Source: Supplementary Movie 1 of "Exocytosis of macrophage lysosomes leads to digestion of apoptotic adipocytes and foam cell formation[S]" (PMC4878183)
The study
The authors co-culture macrophages with live or dead adipocytes, fat cells that can be far larger than a macrophage, to study how the two cell types interact where they touch.

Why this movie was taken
It is live ratiometric pH imaging at 37°C. If it is Movie 1, mouse J774 macrophage-like cells are with live 3T3 L1 adipocytes; in Movie 2 the adipocytes are apoptotic. Adipocytes were labelled with CypHer 5E (pH-sensitive) and Alexa488 (pH-insensitive); macrophages carry no label. The ratio of the two dyes reports pH and is computed only where Alexa488 signal is present. Single panel: colour (blue in the first and last frames) over a grey transmitted-light image. No colour key is visible, so which pH blue stands for is not known. 20 frames; no clock or scale bar is visible, and the frame interval is not stated.

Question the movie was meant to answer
What is the pH of labelled adipocyte material where macrophages and adipocytes meet, and does it change over time?

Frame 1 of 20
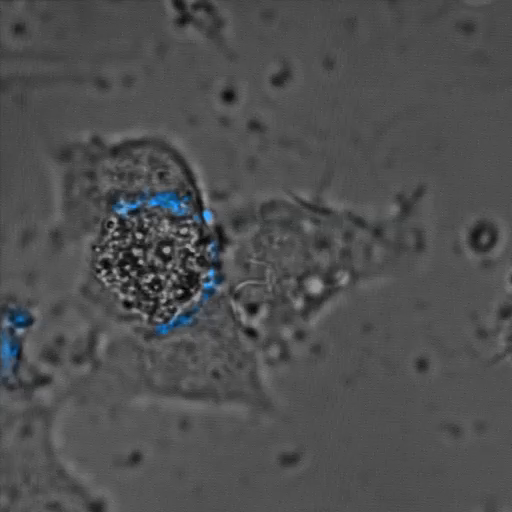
The droplet-packed cell is probably the adipocyte: its rounded body is crowded with small refractile lipid droplets, as is typical of 3T3 L1 cells. The flatter cells pressed against it are probably J774 macrophages, although they carry no label and are identified only by form. A macrophage normally engulfs a target and acidifies it in a sealed phagosome, but an adipocyte may be too large to swallow whole. In other work, J774 macrophages facing large lipoprotein aggregates build an actin-dependent, surface-connected contact, release lysosomal contents into it and acidify parts of it with plasma-membrane V-ATPase (PMC4813320). The movie tests whether labelled adipocyte material at such contacts is acidic: CypHer 5E brightens as pH falls, while Alexa488 corrects for the amount of label.

At the start, labelled material already lies in a discontinuous band along the adipocyte's borders with its neighbours. A compact, strong spot sits where the upper and flank neighbours meet, and a separate deposit lies among other cells. The ratio is the same in all of them, so no patch stands out as a distinct pH compartment. No key gives its value. In the companion movie, however, most of a labelled droplet-filled cell shows a similar ratio, while label beside and within macrophages differs sharply. If the two share a scale, the ratio here probably reports the less acidic end. Unmarked regions have no usable Alexa488 signal, so their pH is unknown. The droplets look intact and label is confined to the margins, which would suit a live adipocyte but does not prove it.

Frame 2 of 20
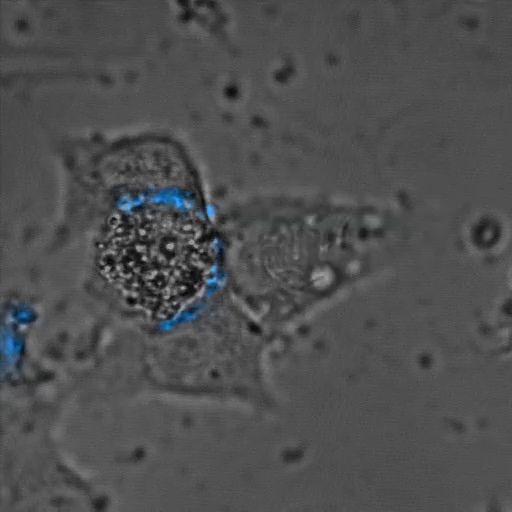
The macrophage-like cells stay motile while their contact with the adipocyte holds steady. The neighbour on the adipocyte's flank has reshaped most: the thin, branched process at its far end has largely withdrawn, the long fold along its upper margin has gone and its body is more wedge-shaped. Fine curved folds over its middle have changed pattern, so its upper surface is ruffling too. Its large vacuole persists, while smaller vesicles near it have rearranged. Actin-driven protrusion and retraction probably underlie this remodelling, which fits a macrophage identity but does not prove it.

The droplet-packed cell keeps its outline and droplet pattern, so nothing shows it being broken up or losing lipid over this interval. The labelled material keeps nearly the same patches along its borders, and its ratio does not change. The material therefore seems held at the contact, with no visible change in its pH. A compartment already at steady pH and one not yet acidifying would both look like this.

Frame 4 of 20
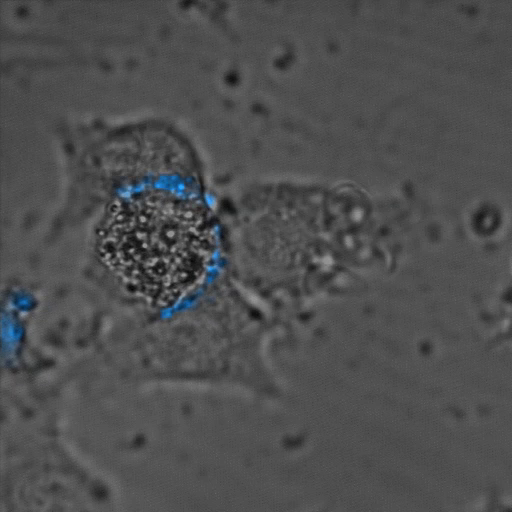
The macrophage-like neighbour that was wedge-shaped is now ruffling strongly at the end away from the adipocyte. Thin curved folds appear along its margin and far tip, then that end becomes blunter, with a rounded membrane fold around a cluster of refractile vesicles. The large vacuole loses its clean round outline, but a refractile patch stays at its site beside several smaller bright bodies; it may have shrunk, split or shifted in focus. Actin-driven ruffling with macropinocytosis, common in macrophages, is a likely explanation, but no fluid uptake is measured, and these vesicles carry no detectable adipocyte label.

The upper and lower neighbours, which border the thickest labelled patches, change far less. The label keeps its position relative to the droplet-packed cell, mostly just outside its droplets, so it could lie in the contact or just inside the neighbours. Its ratio does not shift: vigorous remodelling nearby has not visibly altered the pH of this material, and the droplets remain intact.

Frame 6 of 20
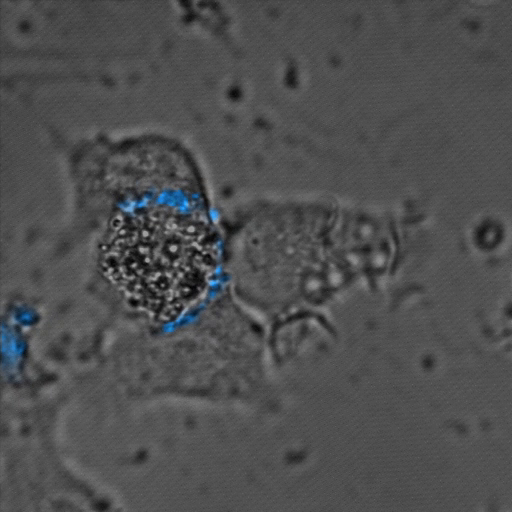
The macrophage-like neighbour on the adipocyte's flank keeps turning over its membrane at the end away from the contact. A looped fold first curls over its upper surface and then flattens. By now a broad, arched ruffle has risen from its lower margin, next to the lower neighbour, and a steep fold stands at its tip. About five round, refractile vesicles are now distinct at that end. This order fits ruffles closing into macropinosomes, but some bright bodies were there before the loop, no closure is seen, and focus could sharpen them. The vesicles still carry no detectable adipocyte label, so they are probably fluid-filled rather than ingested adipocyte material.

At the contact, the adipocyte keeps its droplets and its labelled patches stay in place, with no sustained ratio change. The active ruffling is therefore spatially separate from the labelled material, whose measured pH appears steady so far.

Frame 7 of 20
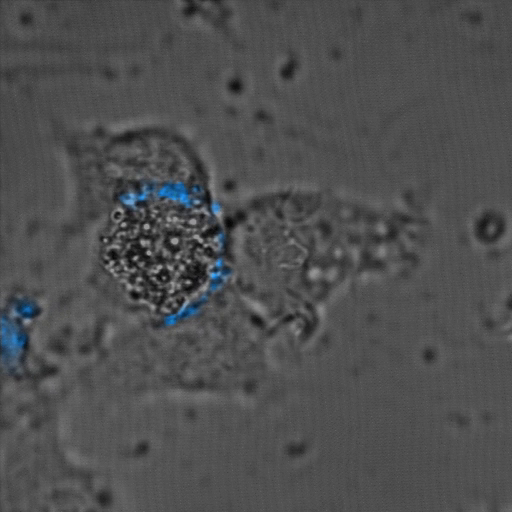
The macrophage-like neighbour on the adipocyte's flank now ruffles again over its middle, as it did at the start, as well as at its far end. The broad arch on its lower margin has folded into a compact, hooked curl, and the steep fold at the tip is gone, leaving a ragged end. A thin angular fold has appeared over the middle of the cell and a curved one along its upper margin. Such rapid turnover probably reflects local bursts of actin assembly followed by collapse. The curling arch could be trapping fluid or simply falling back, since no sealed vesicle is seen forming from it. Of the round vesicles, two stay distinct while those nearer the tip have become indistinct, through shrinkage, movement or loss of focus.

These folds now lie nearer the adipocyte, but they carry no detectable label and do not reach the contact. The main labelled patches keep their arrangement and ratio, and the adipocyte keeps its droplets. The spot where the upper and flank neighbours meet weakens by about a quarter without a change in ratio, so it is losing label or leaving focus rather than changing pH. Ruffling therefore still shows no visible link to pH at the contact.

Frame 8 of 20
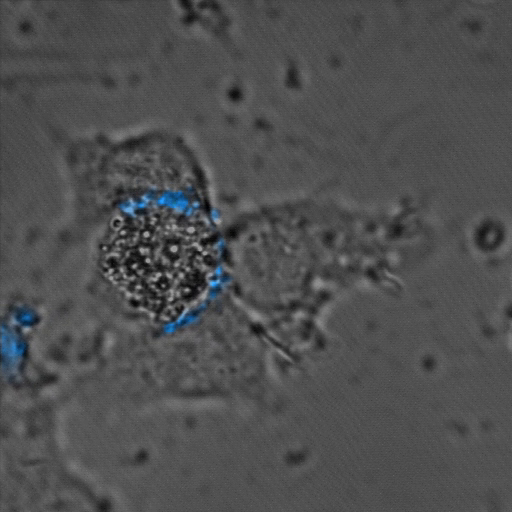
The macrophage-like neighbour on the adipocyte's flank has taken down one set of ruffles and raised another. The angular fold over its middle and the curved fold along its upper margin are gone. The hooked curl has broken up into a cluster of small, irregular bodies, while a thin, straight fold now runs along the border with the lower neighbour. The far tip is narrower and carries new forked and wavy folds. Membrane collapsing back onto the cell could explain the cluster and may have trapped fluid, but sealed macropinosomes cannot be told from crumpled folds here. One of the two round vesicles remains visible and the other is hard to make out.

The upper neighbour now remodels modestly too: its smooth dome has become more angular, though its base stays against the labelled band. The labelled spot at its corner with the flank neighbour falls to about half its initial strength, with no change in ratio. This means less label in view, by movement, loss or focus, and gives no evidence of a pH change. The main bands hold their places and ratio, and the adipocyte's droplet pattern is retained, so the broad contact stays stable while the free surfaces turn over.

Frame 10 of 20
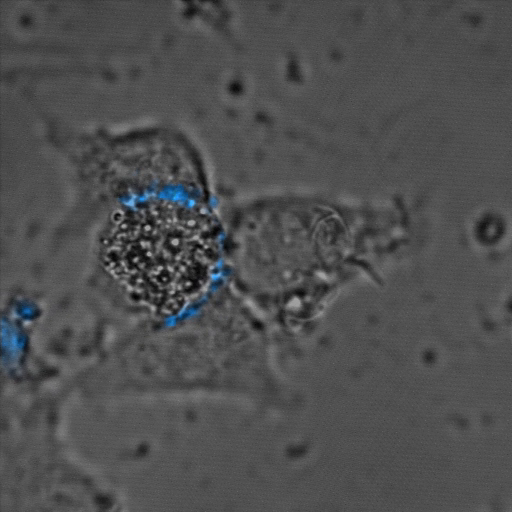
The macrophage-like neighbour on the adipocyte's flank is now folding its ruffles into rings, the clearest sign so far of macropinocytosis. The straight fold along the lower neighbour vanishes, and the cluster of small bodies beside it gives way to a rounded fold. That site then holds a strongly refractile body partly enclosed by thin arcs. A second, nearly circular fold appears over the cell's upper surface, while the far tip narrows. Such rings resemble circular dorsal ruffles or macropinocytic cups, in which actin raises a closed wall of membrane that can seal over fluid. The refractile body is probably a new fluid vacuole, but sealing is not seen, and an older vesicle coming into focus remains possible.

Neither ring carries detectable adipocyte label. The upper neighbour's dome has smoothed again, so its angular shape was transient. The labelled bands stay at the contact with no sustained ratio change, and the adipocyte's droplets persist, so drinking at the free surface still shows no visible coupling to pH at the contact.

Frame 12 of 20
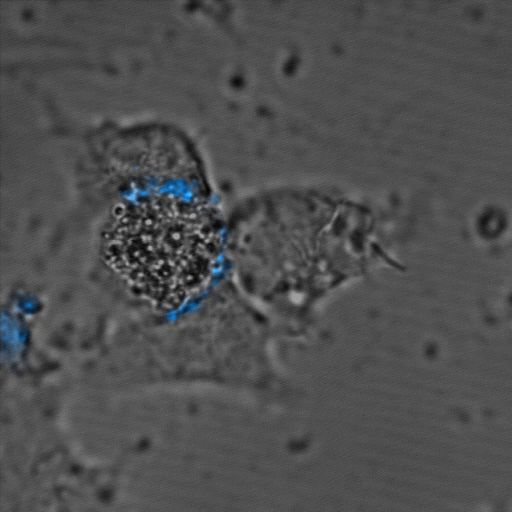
The macrophage-like neighbour on the adipocyte's flank has dismantled both rings, but the refractile body that one partly enclosed remains. It persists near the lower margin after the arcs disappear, which strengthens the case for a fluid vacuole, though sealing was not seen and it could predate the ring. A spike on that margin and a loop at the far tip come and go, leaving branched folds and a straight projection at the tip, so actin-driven turnover probably continues. Another cell, well away from this adipocyte, briefly raises a looped fold too, suggesting that such ruffling does not require this contact.

The upper neighbour rounds into a more compact dome while keeping its base on the labelled band. A tiny labelled speck lies over its body, apart from the band. It might be an ingested adipocyte fragment, but it is near the detection limit and its depth is unknown. The main labelled patches show no sustained ratio change, and the adipocyte keeps its droplets.

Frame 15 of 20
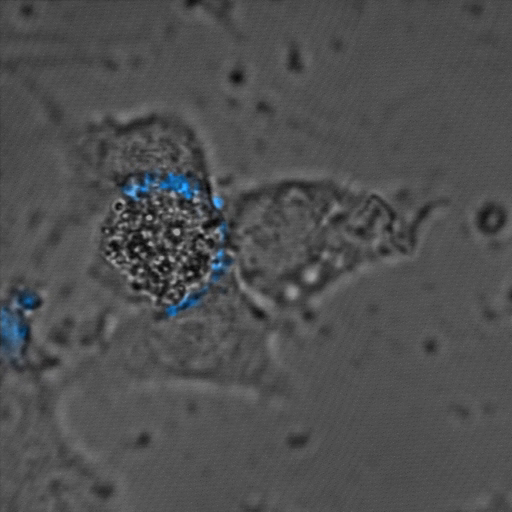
The macrophage-like neighbour on the adipocyte's flank probably gains a second fluid vacuole while its ruffles keep turning over. A long curved fold and upright loops cross its upper surface, then give way to branched folds toward its lower margin. As these clear, a second round refractile body becomes distinct beside the persistent one. This order fits macropinocytosis, but smaller vesicles were already there, so enlargement, fusion or a focus change could also explain it. Neither body carries detectable adipocyte label, and the far tip now extends a curved projection.

Where the upper and flank neighbours meet at the adipocyte's edge, the labelled spot that had faded recovers to nearly its starting strength. Its ratio is the same dim or strong, so label is moving in and out of view there, or focus is changing, with no sign of a pH change. The main bands keep their ratio and the droplets persist. The upper neighbour's dome loses its smooth edge. The speck over it has not persisted, which weakens the case for an ingested fragment.

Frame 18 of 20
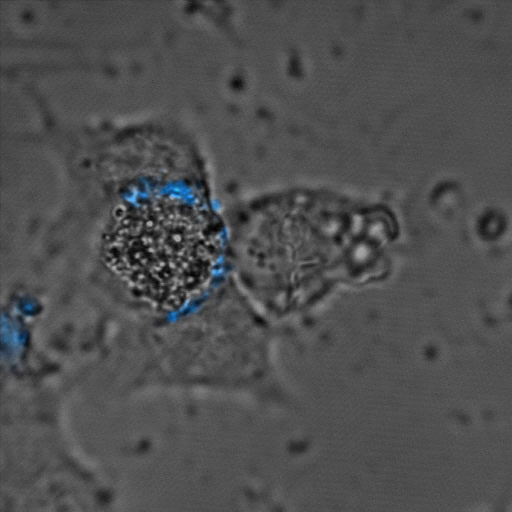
The macrophage-like neighbour on the adipocyte's flank shifts its vacuole-rich zone to its far tip, probably through continued macropinocytosis. The slender curved projection is withdrawn, leaving a blunt end with spiky folds and several small refractile bodies. That end then draws back and rounds into broad curled folds around a cluster of larger, brighter bodies, one of which stays in place throughout. The paired vacuoles near the lower margin first persist, then give way to smaller, fainter ones. Macropinosomes are known to shrink as they lose ions and water (PMC9630563), and can fuse, but movement or defocus could also explain the exchange. Thin branched folds also cross the cell's middle, so its surface is still turning over.

None of these structures carries detectable adipocyte label. A short labelled extension now rises from the upper band toward the upper neighbour's body, perhaps material drawn along or into that cell, though its depth is unknown. The corner spot begins to weaken again, and the separate deposit among other cells has dimmed by about two fifths since early in the movie. Material may be dispersing or leaving focus there; bleaching may contribute, but the upper band has not dimmed. The ratio is unchanged in all of these, and the adipocyte keeps its droplets, so pH in the measured material still appears steady.

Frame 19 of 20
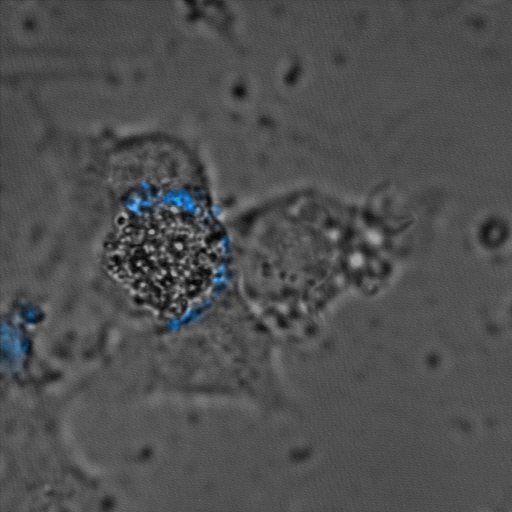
The macrophage-like neighbour on the adipocyte's flank has again swapped one set of ruffles for another. The broad curled folds at its far tip have given way to a thin open loop and pointed projections, and the branched folds over its middle have cleared. Small irregular bodies now crowd its lower margin, probably collapsed membrane or small vesicles. At the tip, two bright round bodies remain distinct after the curls around them disappear. One of them has held its place through several earlier ruffle changes, so they look more like vacuoles than optical effects of the folds, though nothing shows that they hold newly drunk fluid.

The upper neighbour regains a smooth dome, so its rough edge was another reversible change in shape or focus. Its base stays on the labelled band. The labelled extension toward its body is about twice as strong as in the previous frame, but still too small to count as uptake. The spot between the upper and flank neighbours drops to under half its starting strength again. The ratio of the main patches does not change and the droplets persist, so the measured material still gives no sign of progressive acidification or neutralisation.

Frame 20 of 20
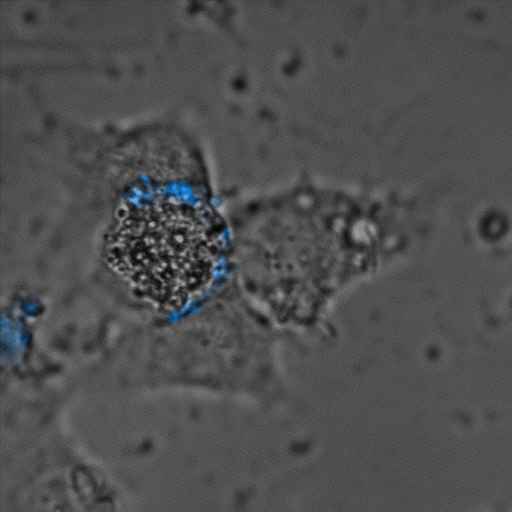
The macrophage-like neighbour on the adipocyte's flank ends the movie still remodelling its vacuoles and surface. One larger refractile vacuole now lies at its far end, where two bright bodies stood before. Macropinosomes are known to fuse, which could explain this, but swelling of one while the other shrinks or leaves focus is equally possible. Another round vacuole becomes distinct beneath the upper margin, the loop and points at the tip are gone, and folds along the lower margin partly enclose a rounded area. A distant cell also raises a looped fold, again suggesting that ruffling does not need this contact.

The adipocyte keeps its droplets, and its labelled patches stay along its borders at the same ratio. The short extension toward the upper neighbour persists without clear growth. The separate deposit among other cells ends at about half its early strength, also with no change in ratio. Over the movie, then, label is lost or moves out of view in places, but the measured material shows no visible pH trend. Macrophage contacts that acidify lipoprotein aggregates have acidic pockets beside neutral material, and their pH fluctuates (PMC4813320). The uniform, steady ratio here therefore fits near-neutral material better, although without a key uniform acidity is not excluded and unlabelled parts of the contact are unmeasured.

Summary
Macrophages usually digest targets in sealed phagosomes, but in other work they face oversized targets with a tight contact into which they secrete lysosomal contents and pump protons (PMC4813320). Here a droplet-packed cell, probably the adipocyte, stays pressed against three macrophage-like neighbours, identified only by form. From frame 1 to 20 it keeps its droplets, and labelled material stays along its borders with them. The flank neighbour meanwhile rebuilds its surface continually. It withdraws a branched process by frame 2, raises a broad ruffle by 6, forms rings by 10, and shows two round vacuoles near its lower margin by 15 and a larger one at its far end by 20. This order fits actin-driven macropinocytosis, although sealing was never seen. The upper neighbour changes shape reversibly with its base on the label. No engulfment or droplet loss is visible, and the ratio never shifts. The amount of label does change locally: a spot between the upper and flank neighbours fades, recovers and fades again, a short extension rises toward the upper neighbour from frame 16, and a separate deposit loses about half its signal. Elapsed time is unknown because the frame interval is not given.

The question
The movie shows no pH change. The ratio is the same, within compression error, in the upper and lower bands, the spot and the deposit in every frame, even as the flank neighbour remodels. The spot is strong in frames 1–6, down to a third by 12, recovered by 15–17 and weak by 19–20, all at one ratio, so label or focus changes there and pH apparently does not. The pH value has no key. In the companion movie, probably the apoptotic case, label fills a droplet-packed cell at a similar ratio, but material beside a macrophage and specks within macrophages differ sharply, and the contact material fades and shifts toward the ratio of the cell body. If those are acidic compartments and the scale is shared, the material here is probably near neutral, as expected of a live-adipocyte control. This is an inference. The ratio is so uniform that a coarse or clipped display could hide small changes. Unlabelled parts of the contact are unmeasured, and the label could lie in the contact or inside either cell.

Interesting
First, label lies mainly on the borders facing the three neighbours and is scarcely detectable on the opposite margin (all frames), whereas in the companion movie it fills the cell body. Contacts might gather or retain surface material of an intact adipocyte, or the display threshold may hide weaker label. The pattern is clear, its cause uncertain. Imaging Alexa488 alone in three dimensions, with and without macrophages, would test this.

Second, the flank neighbour ruffles at its far end and over its upper surface, while its border with the adipocyte stays quiet (frames 1–20). Contact might locally suppress ruffling, or the cell may simply be polarised. I am confident of the pattern, not the cause. An actin reporter and fluid-phase dextran, compared with isolated macrophages, would test polarity and drinking.

Third, the labelled deposit among other cells fades steadily to about half between frames 4 and 20, while the upper band does not fade and the lower band loses only about a fifth. It could be adipocyte material being dispersed or degraded, or slipping out of focus; uniform bleaching alone does not explain the difference. The unchanged ratio gives no sign of acidification. A macrophage membrane marker, a lysosomal marker and a wider field would help.

